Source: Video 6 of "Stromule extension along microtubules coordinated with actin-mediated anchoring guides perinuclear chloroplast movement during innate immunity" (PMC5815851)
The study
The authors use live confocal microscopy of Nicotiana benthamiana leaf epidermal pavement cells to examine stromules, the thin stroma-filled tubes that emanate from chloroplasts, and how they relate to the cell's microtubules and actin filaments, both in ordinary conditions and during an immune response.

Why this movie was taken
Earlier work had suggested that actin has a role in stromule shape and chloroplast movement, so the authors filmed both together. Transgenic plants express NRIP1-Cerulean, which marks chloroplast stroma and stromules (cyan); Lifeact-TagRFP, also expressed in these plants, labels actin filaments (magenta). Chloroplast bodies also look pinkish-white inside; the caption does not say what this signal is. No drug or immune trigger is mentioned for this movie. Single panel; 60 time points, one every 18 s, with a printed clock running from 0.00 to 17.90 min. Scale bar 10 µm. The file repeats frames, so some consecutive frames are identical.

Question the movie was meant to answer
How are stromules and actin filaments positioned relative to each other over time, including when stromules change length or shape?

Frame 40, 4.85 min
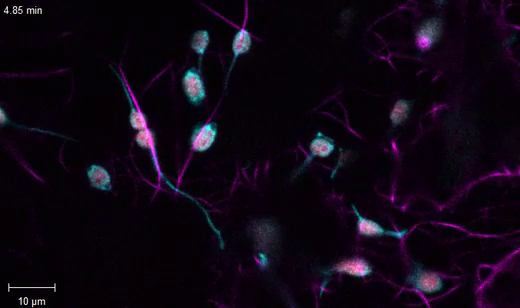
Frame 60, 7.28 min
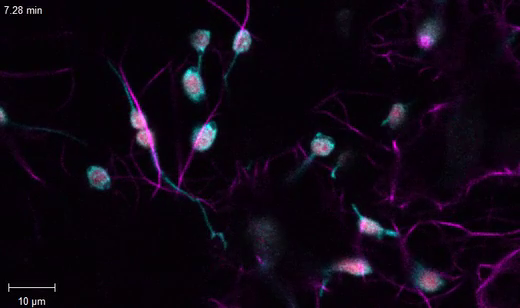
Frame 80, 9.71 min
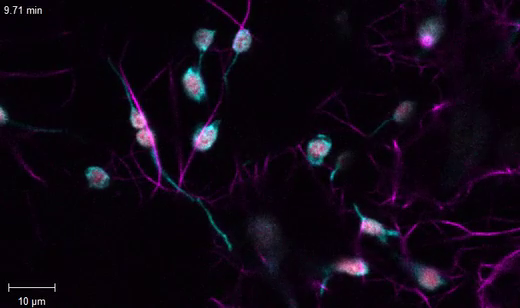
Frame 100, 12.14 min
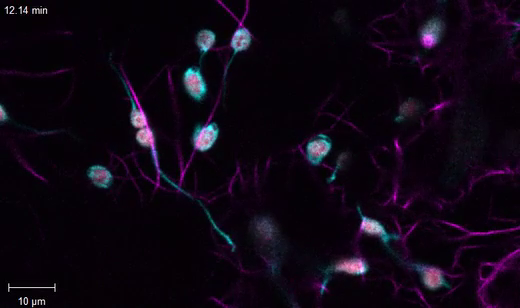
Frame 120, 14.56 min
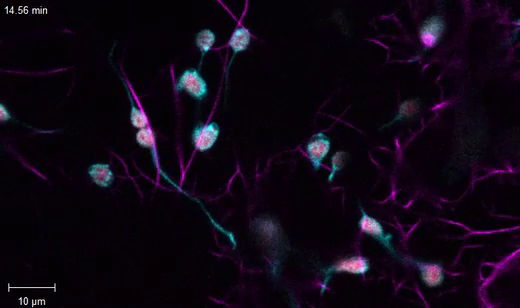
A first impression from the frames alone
One stromule recoils onto a small actin focus and stays across it for over 14 minutes. Seen: between 3.03 and 3.34 min the tube shortens by about 3 µm in one step and its tip stops at a compact Lifeact focus. It later extends a little beyond, and the tube and focus stay overlapped to the end, with the focus looking star-like in later frames. Other tip contacts last only a few minutes. Inference: some actin foci may clamp a stromule's side rather than its tip, allowing growth through the contact. Overlap in one plane does not prove attachment.

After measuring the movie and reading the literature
Chloroplast tube recoils near an actin spot, regrows
One thin chloroplast tube, already lying across a small actin spot, suddenly shortened until its bright end was about 1 µm short of the spot, was back at the spot 18 seconds later and then grew a little beyond it, which largely matches the "actin anchor point" behaviour the source paper already reports.

Stromules are thin stroma-filled tubes from chloroplasts. The first reader saw one recoil onto a small actin spot, stay across it for over 14 minutes, and suggested that actin may clamp a tube's side.

First, what could not be settled. Attachment needs depth, an envelope label or removal of the actin, and none is available. The chance controls give weak support: a tube placed at random stays in unbroken overlap with actin in 4.0% of placements, and in 9.9% when placed within 1.5 µm of actin; 24% of this tube's retraction path lies within 0.43 µm of actin. The tube was also picked after the fact.

What is seen, in one event: between 3.03 and 3.34 min the bright tip moved about 4 µm towards the chloroplast. Stroma signal was conserved and gathered near the body, so the tube shortened, and the image did not jump. Afterwards tube and actin overlap in 48 of 48 frames.

The first reader's order of events needs correcting. The tube already lay across the spot from frame 1. On recoil the bright tip did not stop at the spot but sat about 1 µm short of it for one frame, then was back, held for three frames and grew up to 2 µm beyond in a new direction. Whether the tube fully let go is unclear: a weak green spot stays on the actin focus in the gap frame, at the top of the range for actin alone. It could be bleed-through or a thin strand still attached. Late on, the brightest actin lies 0.64-0.85 µm from the tube. A neighbouring tube also kept its end near an actin junction for about five minutes.

My best reading, at about 55%, is that an actin-associated site along the tube, perhaps through the ER, affects it. Coincidental crossing on a shared path is nearly as likely (about 40%).

The source paper already holds the main idea: actin anchor points along stromules, 77.1% of retracting tips pausing at actin, and some retractions passing actin. Fig 6B-C shows kink and retraction to actin, Fig 8B and Video 9 retraction then re-extension, and Fig 9A an 18-minute hold. Fig 6A marks this very stromule in a still. A later paper ties snap-back to broken ER contacts. What is left is a one-frame gap and return, in 1 of 4 retractions I looked at. I score it low.

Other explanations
1. Coincidental crossing, with regrowth along the same ER channel or microtubule (about 40%). For: chance rates above; the bright tip was not held at the focus at 3.34 min; brightest actin moves off the tube late on. Against: the bend and the 3-frame hold at the focus. Untested: ER and microtubules not imaged here.
2. ER contact site sitting on actin (counted inside the 55%). For: PMC10726010 reports stromule snap-back when envelope-ER connection breaks, and contacts away from the tip. Against: nothing here; no ER label.
3. Focus change or image jump (under 5%). Against: stroma conserved and concentrated near the body; step 0.15 px or less. In its favour: total signal falls to 5891 one frame later, so some depth change after the recoil is possible.
4. Bleed-through making the overlap (under 3%). Against: green at the focus later reaches 60-113, far above actin-only peaks (maximum 31 in the frames tested). It may explain the weak spot in the gap frame only.

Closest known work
PMC5815851 (source, opened: passages and Figs 6-9 with Fig 6 supplements). Same: side or kink anchors on actin, retraction to them, long holds (4 min in Fig 6C, 18 min in Fig 9A), re-extension beyond (Fig 8B). Left as new: only the one-frame gap and return at one site, 1 event.

PMC10726010 (opened, passages). Same: snap-back on loss of a contact, contacts away from the tip. Differs: ER contacts, no actin label in those experiments as read.

Seen only in search results: PMC5441911 (NET3B, ER-actin link), PMC11094753 (stromule geometry). Gunning 2005 (stromule tensioning and anchoring) seen only as a reference title.

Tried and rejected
- Focus drop: unlikely, stroma conserved at the recoil; the later fall to 5891 is noted against this.
- Image shift: 0.15 px or less.
- Full release from the focus: my first draft took this as shown. The gap-frame check found a weak green spot on the focus that cannot be told from bleed-through, so the claim was withdrawn.
- Chance overlap: 4.2%, then 4.0% overall, 5.7% within 3 µm and 9.9% within 1.5 µm of actin. Weak support only.
- Shared drift of tube and focus as evidence of attachment: not usable, the image and region drift by similar amounts.
- Tip finder failed at 0.61-1.21 min; a check supplies those tips.
- First crop of the neighbouring tube missed it, redone.

